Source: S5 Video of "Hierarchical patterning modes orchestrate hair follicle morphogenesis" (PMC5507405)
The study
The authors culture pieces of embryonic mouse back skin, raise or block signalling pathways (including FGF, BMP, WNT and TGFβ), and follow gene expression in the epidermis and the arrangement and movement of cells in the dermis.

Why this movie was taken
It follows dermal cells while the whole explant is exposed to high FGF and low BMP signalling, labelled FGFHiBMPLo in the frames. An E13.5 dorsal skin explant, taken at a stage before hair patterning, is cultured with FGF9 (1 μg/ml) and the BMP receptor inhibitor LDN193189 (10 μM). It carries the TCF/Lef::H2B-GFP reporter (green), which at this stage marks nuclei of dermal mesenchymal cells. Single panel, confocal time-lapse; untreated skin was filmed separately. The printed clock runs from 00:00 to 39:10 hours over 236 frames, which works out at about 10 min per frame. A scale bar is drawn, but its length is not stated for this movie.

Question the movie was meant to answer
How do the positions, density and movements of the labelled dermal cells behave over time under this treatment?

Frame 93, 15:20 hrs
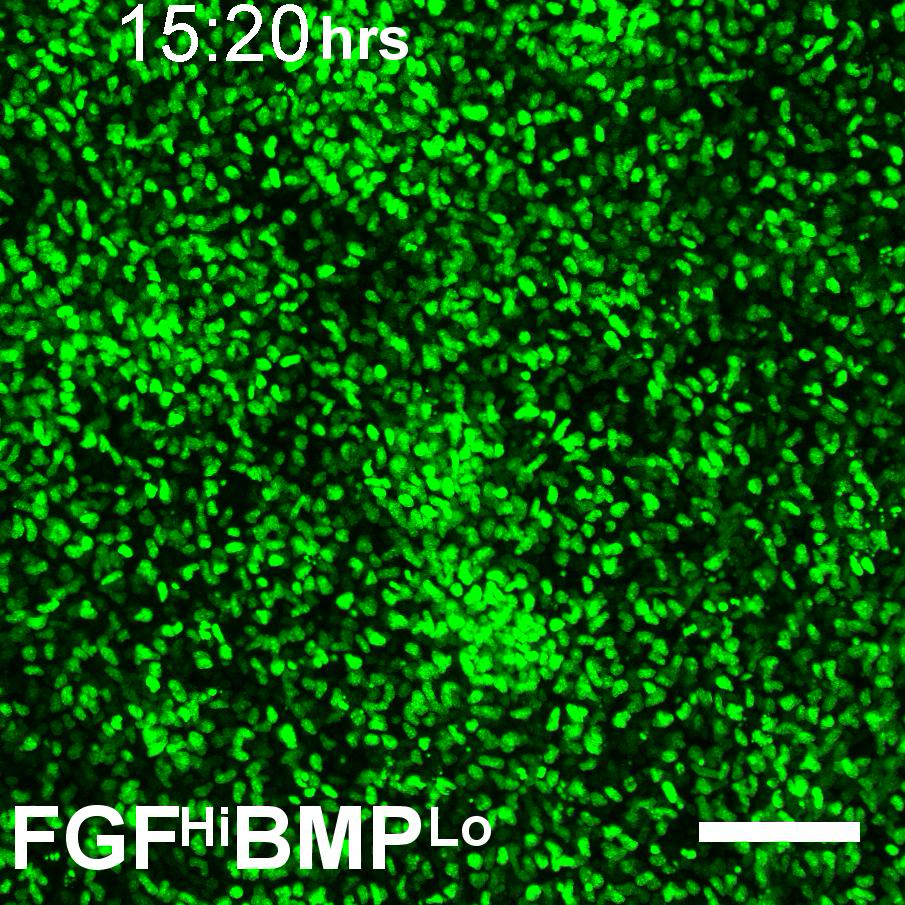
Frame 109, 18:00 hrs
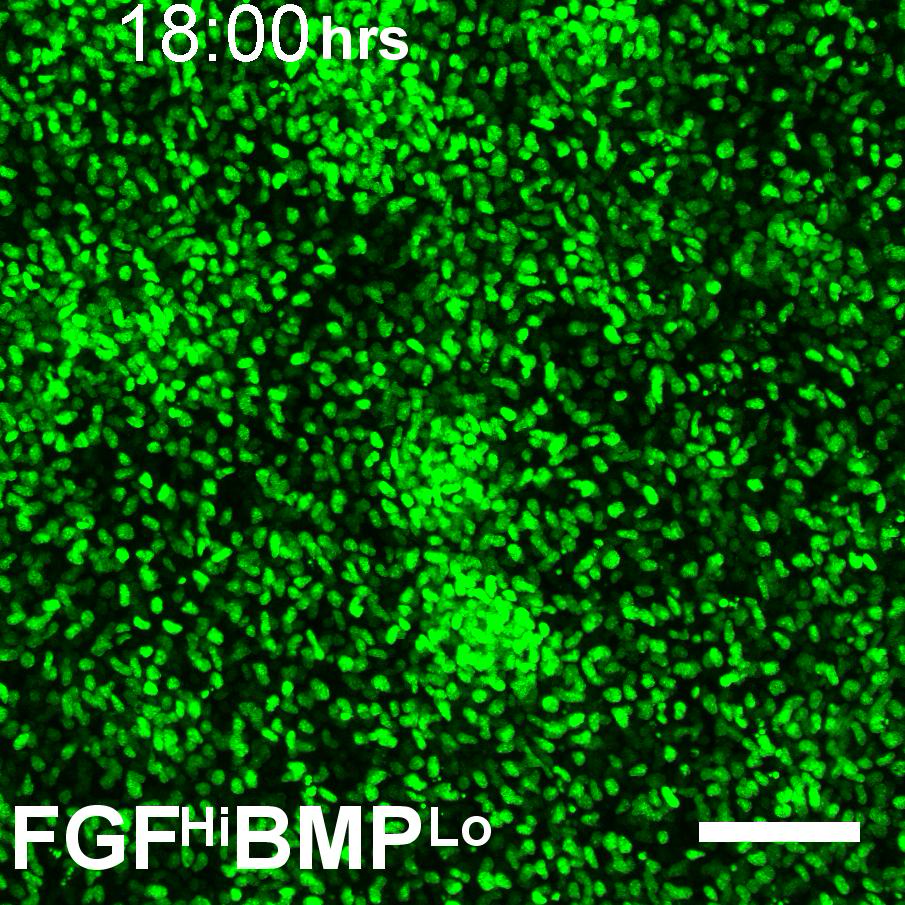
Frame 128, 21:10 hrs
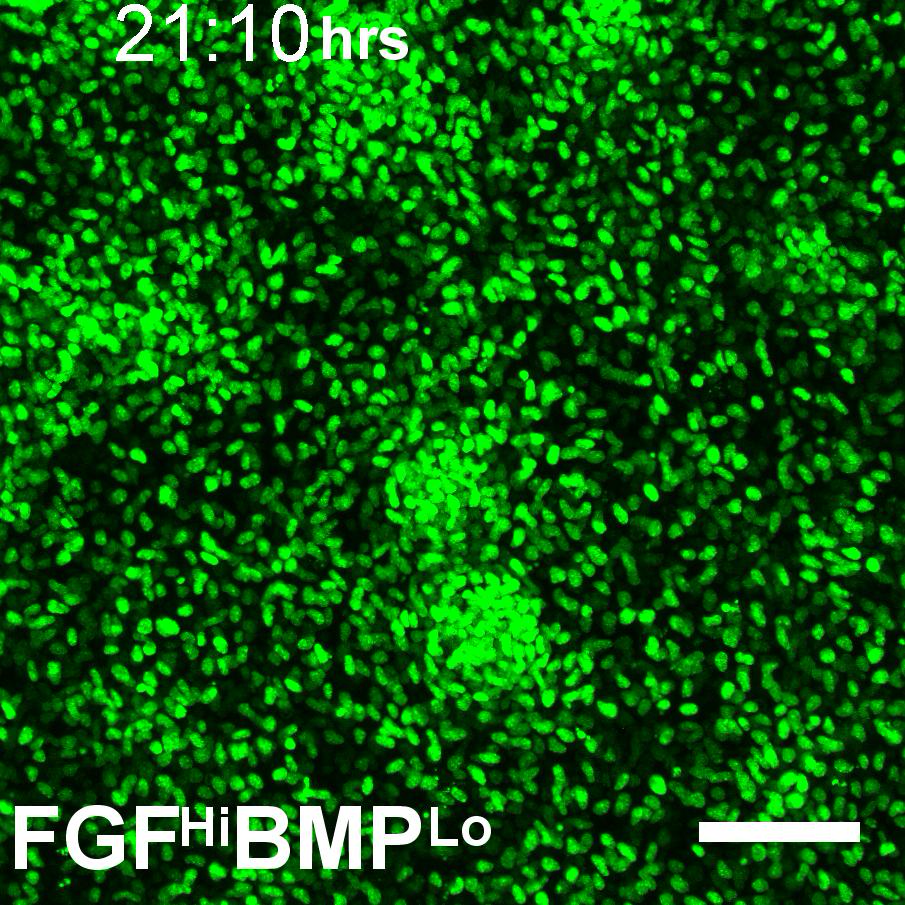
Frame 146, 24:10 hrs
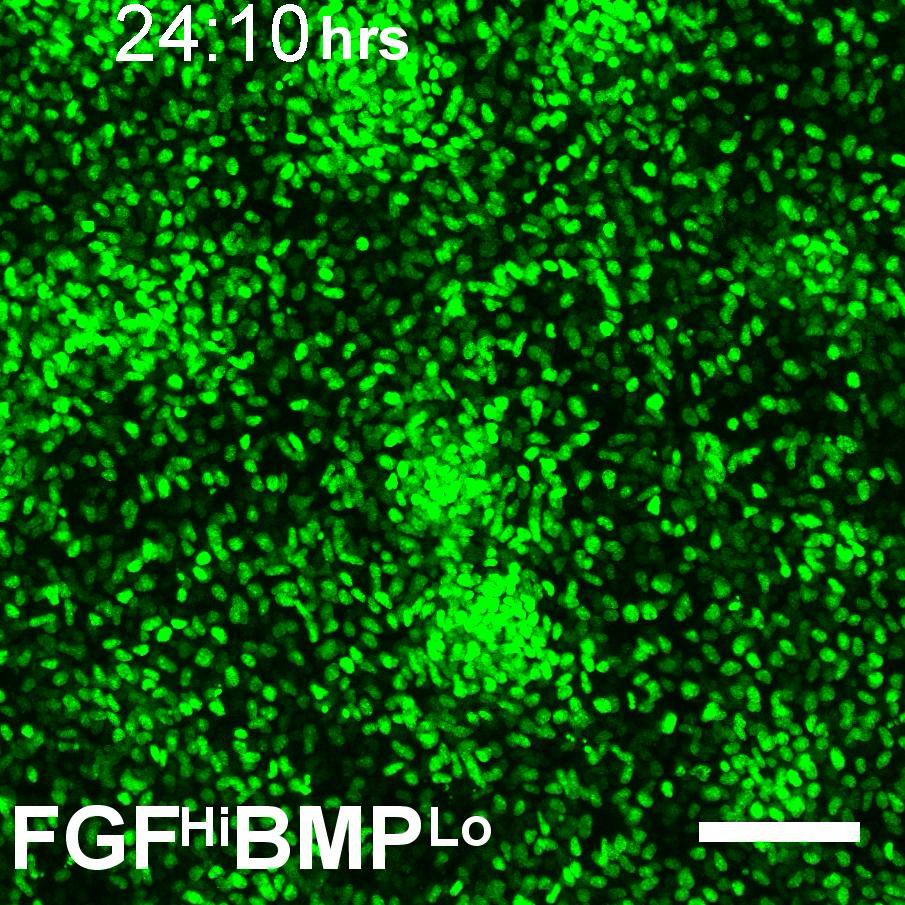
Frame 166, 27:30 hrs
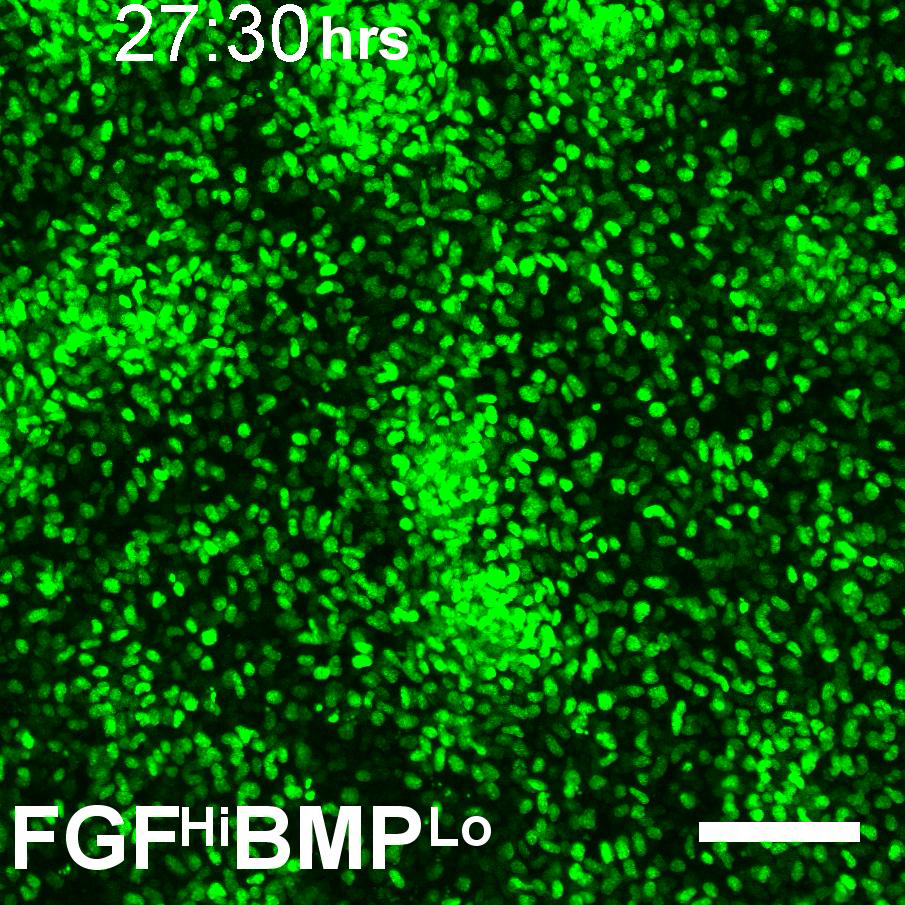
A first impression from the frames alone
Core dimming may follow each aggregate's own age, roughly 15 h after compaction. Seen, with approximate onsets: the lower central group compacts by about 14:50 and dims from about 30:30. The upper one rounds by about 17:10 and softens at 32:00-34:30. The upper-margin group tightens around 21:10 and has a dim centre by 35:40. The lower-right group gathers at 21:10-24:10 and is hazy by 39:10. Inference: the order of dimming matches the order of compaction, as if a timed maturation step (differentiation, exit from WNT/β-catenin response, or thickening to a critical depth) starts locally when cells pack. A global drift or photobleaching would act on all sites together. There are few sites and the onsets were judged by eye.

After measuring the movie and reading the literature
Cell clumps dim late; own-age timer unproven
In one piece of cultured mouse skin, all five clear cell clumps lose brightness in their centres late in the film while cells are still moving in, but five clumps formed within about five hours of each other cannot show whether each follows its own age, and light lost in thickening tissue is the likelier cause.

Nothing here can establish why the cores dim: there are no depth data, no second marker and only one explant filmed this way. Nor can five aggregates formed within about five hours of each other separate their own age from clock time.

Under high FGF and low BMP signalling, dermal cells gather into broad aggregates whose centres later dim. That is seen in 5 of 5 clear aggregates, each falling more than random sites usually do. A sixth hardly falls, and the reader's lower-right site never rose above random sites. No splice or drift explains it.

The proposed timer is undecided. In its favour, later aggregates tend to dim later (median rho 0.60 over 162 settings), and measures less affected by clipping give a tighter lag than clock time (SD 1.9 against about 2.6 h). Against it, the two central groups form together yet dim 4-5 h apart, four of five fall fastest within the same three hours, the typical spread over all settings is equal (2.3 h each), and without the lower central group clock time is tighter.

Other movies do not settle it. In S4, 0 of 8 aggregates followed for at least 15 h had dimmed, but seven were followed barely longer than that. In untreated skin 4 of 4 early condensates dim and 0 of 2 late ones do, which fits an age order but also displacement by the growing bud (inference).

One further test bears on cause. While the cores dim, tissue around 5 of 5 aggregates still moves inward, yet fewer nuclei are resolved in the cores. Continued arrival with fewer visible nuclei suits an aggregate thickening or sinking beyond clear view. Confocal signal loss in dense clusters is known, and background haze rises in the same hours. Against this, haze within the two central cores falls and background nuclei had been losing brightness since about 9 h. I put this account at about 50%. It could also make older aggregates dim first, so an age order would not by itself reveal maturation. Real hollowing remains possible: S5 Fig B shows ring-like aggregates at 72 h, without comment. Loss of WNT response is less likely because H2B-GFP is usually long-lived (established knowledge).

The paper analyses 30 h of movement and its 27 h figures precede the dimming. What remains new is a time course of dimming in five aggregates, cause unknown.

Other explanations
1. Age-timed maturation with lower WNT/β-catenin reporter output (about 15%). For: positive rho in most settings, tighter lag with clipping-resistant measures, sharp core nuclei dim (lowC 255 to 207, topM 254 to 140), early-only dimming in S1. Against: n = 5; lowC/upC mismatch; H2B-GFP is usually long-lived (established knowledge), so 6-8 h is fast; 0 of 8 in S4.
2. Real hollowing or cell loss from the core (about 20%). For: core counts fall in 5 of 5; topM and topR end as rings; S5 Fig B at 72 h shows some ring-like aggregates. Against: 5 of 5 outer zones still flow inward; topM and topR cores show outward motion at 29-33 h (+0.4, +1.1 px/h) but not at 34-38 h.
3. Bleaching/phototoxicity plus rescaling as main cause (about 10%). For: shared late window in 4 of 5, flat frame mean, clipping. Against: nuclei 55-85 px out change less (lowC 237 to 230), though the 30-55 px ring of lowC falls from 255 to 168.
4. Epidermal downgrowth displacing condensates: likely in S1 (inference); unlikely here, as placodes are absent at 27 h in FGF+LDN (Fig 4).

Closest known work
Nearest: PMC5507405 (source, opened), same reporter and treatment, ring-like aggregates at 72 h in S5 Fig B. Left as new: only the time course of dimming in 5 aggregates of one explant, cause unknown. PMC4909318 (passages opened): depth attenuation of a stable marker in dense spheroids; different tissue, no time course of this kind in passages read. PMC6107334 (passages opened): normal condensation by directed migration; no reporter dimming in passages read. PMC10553821 (passages opened): same reporter skin, mitotic dispersal; no core dimming in passages read. PMC11456528 (abstract only): up to about 70% signal loss with depth.

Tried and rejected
Splices, frozen frames, drift: excluded. Age order: undecided. 49 bright blocks: rise against fall rho 0.33, nominal p 0.02, but blocks are not independent and lag spread (4.9 h) is no smaller than clock spread (4.8 h). Peak brightness as predictor: rho 0.30. Outward cell movement as the cause: not supported in the outer zone of 5 of 5. S4 LDN-only panel: many of 23 sites peak together near 38.5-39 h despite half-rise at 18-26 h, so shared-clock steps occur in these films. Positive control: the core/background measure detects early-only dimming in S1.

